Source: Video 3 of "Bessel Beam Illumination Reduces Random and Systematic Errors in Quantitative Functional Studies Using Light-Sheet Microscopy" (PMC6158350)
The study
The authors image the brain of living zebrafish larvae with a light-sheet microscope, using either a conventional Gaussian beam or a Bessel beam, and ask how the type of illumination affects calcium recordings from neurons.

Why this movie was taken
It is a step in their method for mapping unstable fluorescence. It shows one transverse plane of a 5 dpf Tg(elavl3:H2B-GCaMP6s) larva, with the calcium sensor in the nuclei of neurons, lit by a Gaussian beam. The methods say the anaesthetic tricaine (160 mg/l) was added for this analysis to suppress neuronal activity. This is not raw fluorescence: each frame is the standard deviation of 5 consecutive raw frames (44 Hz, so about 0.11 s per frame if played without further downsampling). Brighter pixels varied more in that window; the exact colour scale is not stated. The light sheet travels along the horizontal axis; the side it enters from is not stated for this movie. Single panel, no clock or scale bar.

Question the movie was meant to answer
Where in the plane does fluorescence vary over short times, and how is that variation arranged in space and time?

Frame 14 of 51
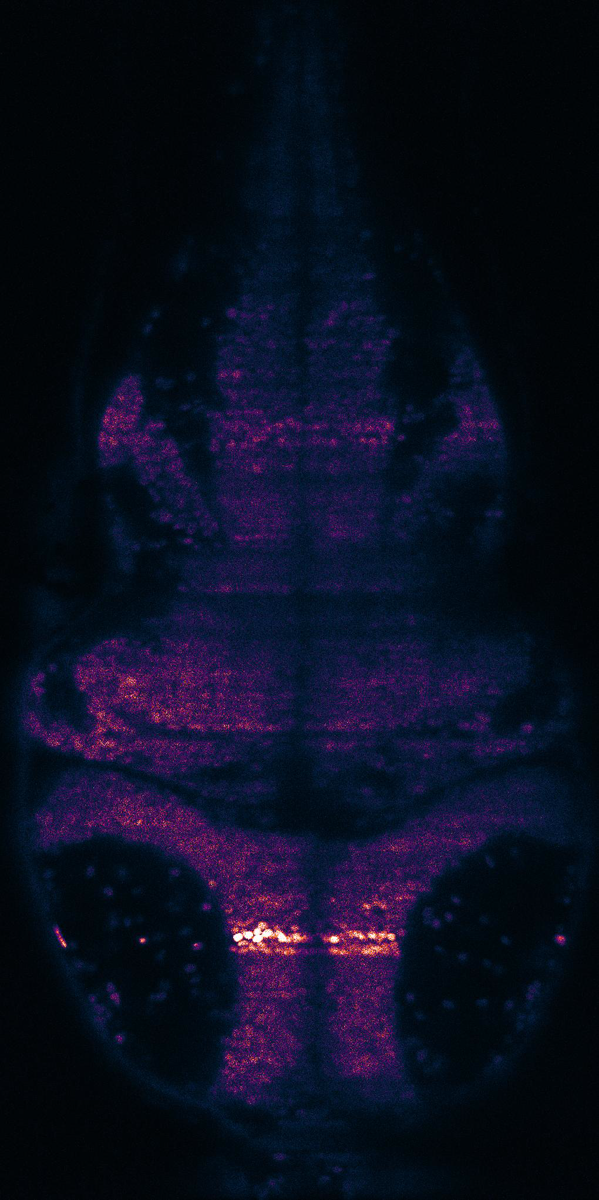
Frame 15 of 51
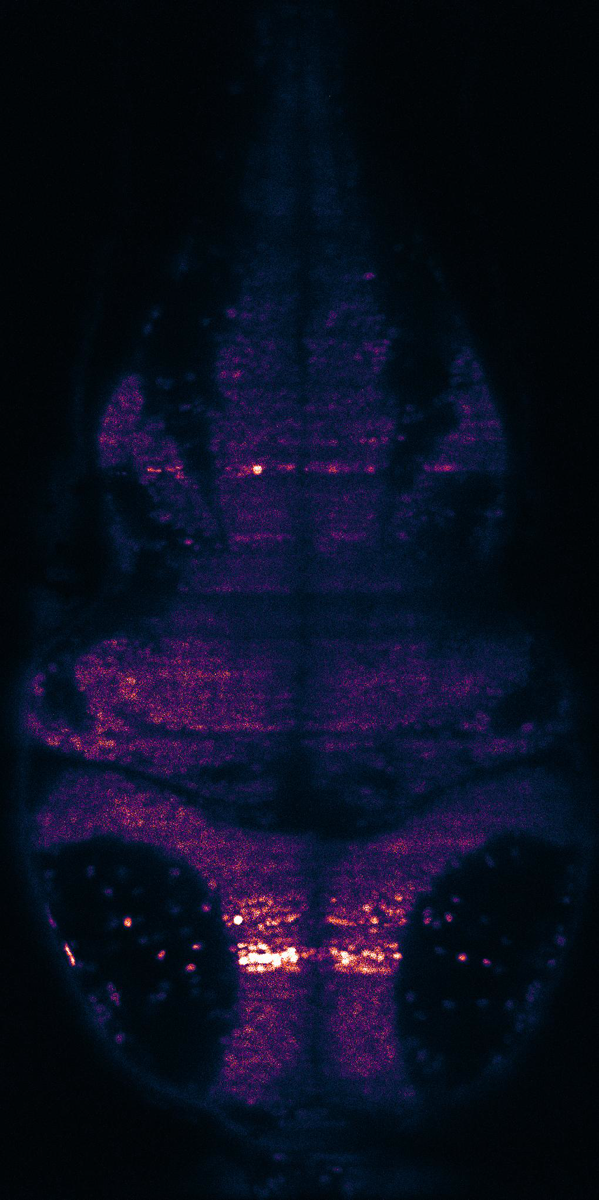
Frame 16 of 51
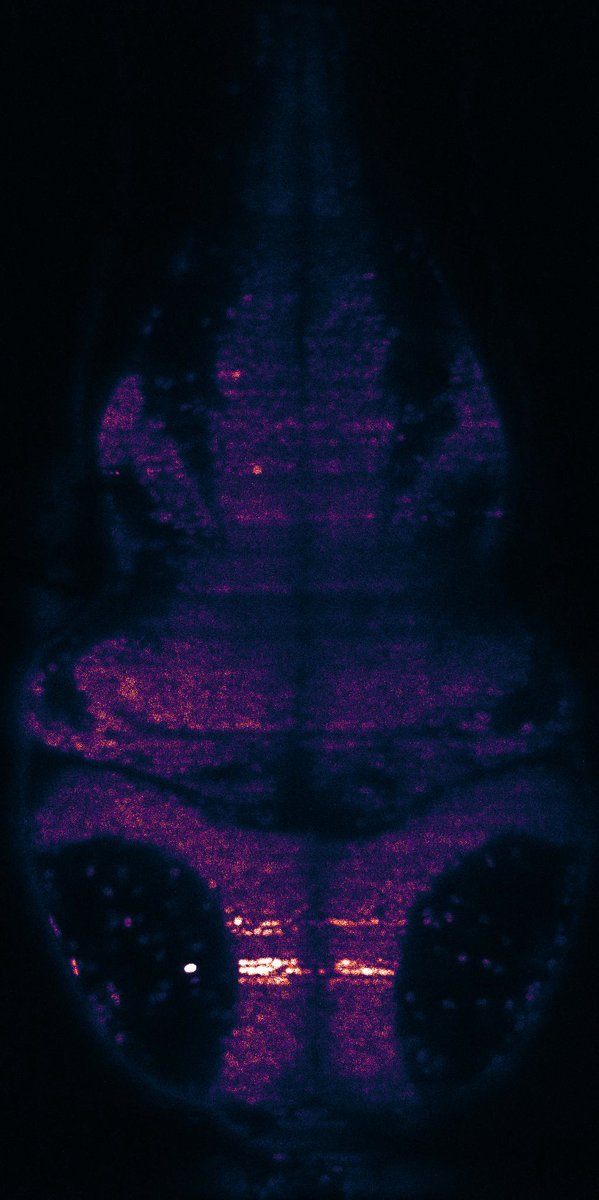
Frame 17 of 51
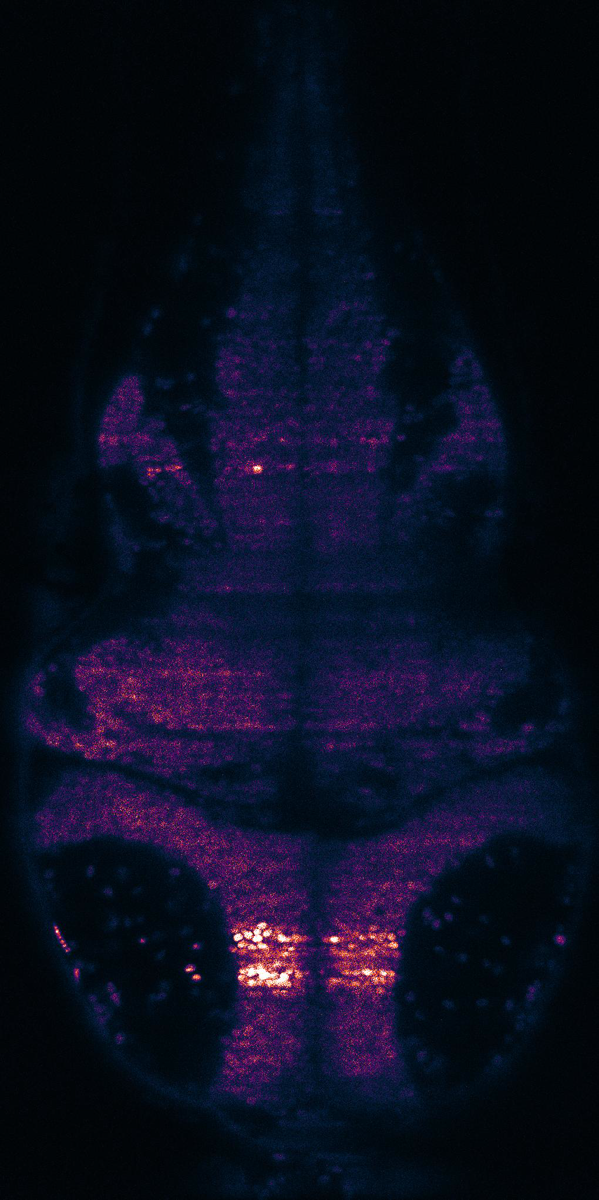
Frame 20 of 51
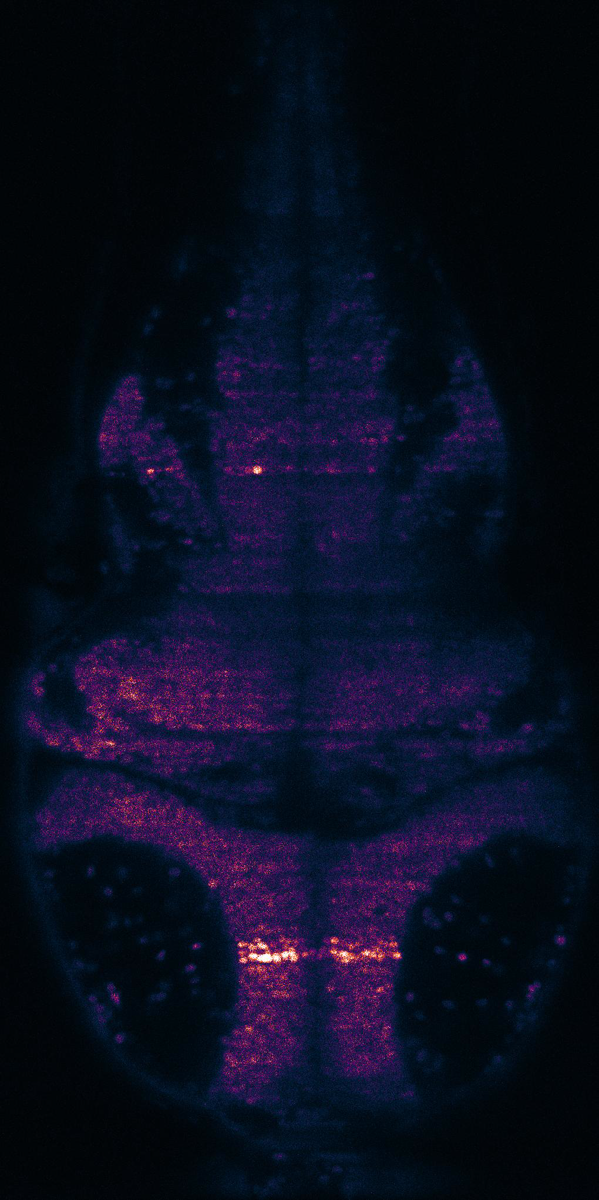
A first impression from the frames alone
Band arrivals look irregular but fit multiples of one beat of about 0.4 s, which would mean heartbeat-gated entry with skipped beats. Seen: bands first appear near one caudal tectal level at about frames 12, 15, 18, 26, 34, 38, 45 and 49. The intervals are 3, 3, 8, 8, 4, 7 and 4 windows. Inference: they sort into one beat (3-4 windows) or two beats (7-8 windows) of roughly 3.7 windows, about 0.41-0.42 s or 2.4 Hz if the movie runs at 0.11 s per frame. The fast steps (around frames 14-15, 28-29, 35-36, 46-47 and 50-51) fall at a similar phase. Established knowledge: a larval heart beats a few times per second, and sparse blood cells need not be present on every beat. This revises my notes, which took unequal intervals as evidence against heartbeat control. There are only eight arrivals, each read to about one window, and I chose the period after seeing them, so this is suggestive only.

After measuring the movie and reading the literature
Blood-cell arrivals show no tight heartbeat timing
Moving bright stripes in a larval fish brain, at least six of eleven of them traced to blood cells seen in a vessel at the brain's edge, arrive at irregular times in the raw recording, so the proposed tight 0.4-second heartbeat timing is not supported, although loose timing cannot be ruled out.

Two limits come first. No movie records the heart, so cardiac phase cannot be tested directly. And eleven arrivals can exclude tight timing but not loose timing: power is 100% for 1.5 frames of jitter and only 28% for 3.5.

In this larva, stripes of changing fluorescence sweep across both optic tecta. The first reader timed eight arrivals in the processed movie and proposed that blood cells enter on a beat of about 0.4 s, with skips. Each movie frame condenses five raw frames of Video_1, so the raw movie gives a finer clock for the same recording.

All eight arrivals are real, to about one window; three more were missed. Bright objects slide along a vessel at the left tectal edge, and six of eleven stripes coincide with such an object to within about two frames. Three have no visible object. The authors attribute these stripes to red blood cells and call their flow irregular.

The beat does not survive. A single nucleus lit by each stripe gives eleven clean times. Their intervals, in proposed beats, are 3.44, 0.60, 0.82, 2.35, 2.13, 1.09, 1.80, 1.09, 0.38 and 0.33; three of ten lie near whole numbers, as chance predicts. Phase locking is R=0.40, p=0.33. The reader's binned times give R=0.77, but p=0.235 once the choice of period is counted, and 15% of random sets do as well. The fast steps are not significantly locked either (ten cells, R=0.47, p=0.11).

Some results lean the other way. In the Bessel movie, eight cells show three equal intervals of 34 frames and a best rate of 2.62 Hz, but this is not significant (scan p=0.50). That, and the low power for loose timing, is why I keep 0.15 for loose heart gating. A hindbrain vessel with 25 crossings shows no 2.4 Hz beat (p=0.45).

Overlapping cells in the tectal vessel change speed together (two pairs, pooled r=0.88; one pair tracked directly, r=0.70). This hints at shared flow changes, but it covers one episode, and no rate is established: 1.7-1.8 Hz fails the scan, and peak-speed times do not support it (R=0.09). Tissue trembles at 3.05 Hz, of unverified origin, and arrivals do not follow it.

Pulsed flow in fish vessels (PMC2664803) and strongly varying red-cell flux (PMC5747476) are known. What remains is a negative test in one vessel. The apparent beat is best read as a product of binning, few events and a period chosen afterwards; that cause is inferred.

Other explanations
1) Heart-gated entry, loosely timed, about 0.15. For: binned R=0.77; 147-151 beats/min (about 2.5 Hz) at 4 dpf in PMC3419171; in Video_2 three successive intervals are equal (34 frames, 1.85 beats each), best rate 2.62 Hz; Video_1 peak-speed times R=0.47, p=0.11. Against: none significant; Video_1 R=0.40, and its last four arrivals come within 13 frames.
2) Another heart rate. Sideways tissue motion in Video_1 peaks at 3.05 Hz, about 500 times median power, in both halves (3.18, 2.99 Hz). Against: the Bessel movie peaks at 1.38 and 3.44 Hz, arrivals do not lock to 3.05 Hz (R=0.29), speeds do not follow it (p=0.48). Heart origin unverified.
3) Flow pulses change speed, not entry. For: 2 overlapping pairs (3 cells), 19 shared time points, position-corrected speeds agree, pooled r=0.88 at zero lag; one pair tracked directly, r=0.70, n=11 points. Points are autocorrelated and only one episode is covered. Against a set rate: 1.7-1.8 Hz has scan p 0.07-0.15, 2 of 9 leave-one-out fits move to about 1.1 Hz, and peak-speed times show R=0.09 at 1.75 Hz. Speed at 2.4 Hz explains 8% of residual variance, p=0.37; an injected 2.4 Hz modulation was recovered 60 of 60 times.
4) Instrument: 5.41 Hz flicker with harmonics in both raw movies; likely instrumental, does not make moving stripes.
5) Calcium activity: disfavoured, since stripes accompany moving cells and tricaine was given.

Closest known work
Nearest: PMC6158350 (opened), same movie; stripes caused by red blood cells with irregular flow. What is left beyond it is only the arrival times and a negative beat test. PMC5747476 (opened): red cells in zebrafish trunk microvessels, fluxes vary greatly in time with the cardiac cycle and cell dynamics; not brain, no entry-phase test in the passages read. PMC2664803 (opened): caudal blood flow at 52 hpf pulses at the heart rate (example 2.31 Hz); cell motion, not entry of single cells. PMC3419171 (opened): blood-cell velocity in larval midbrain vessels and heart rates; no arrival phase in the passages read.

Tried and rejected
Withdrawn: my earlier late crossings 289.5 and 291.5 and the 0.11-beat interval; the nucleus detector gives 291 and 297, and overlapping cells there had confused the tracks. Withdrawn: 'at least eight of eleven' cell-stripe matches, now six. Repeated frames: no near-duplicates among 300 in Videos 1 and 2. Ridge tracks stick to static nuclei, so speeds were re-measured on visible cells. Other rows (920, 936, 960): no beat restored. Automatic row-925 crossings: R 0.20-0.30 at 2.3-2.5 Hz, but texture extras included. Row-by-row vessel-stripe correlation was weak, 0.2-0.3, against a simple one-to-one match. Video_1 vessel cells alone (8): R=0.50, p=0.59; Video_2 nucleus detector found no peaks and says nothing. Hindbrain vessel: 25 crossings, R=0.16 at 2.4 Hz, p=0.45; 3.05 Hz p=0.10; speed scan p=0.90. Null: shuffled intervals with 50% jitter, one choice among several.

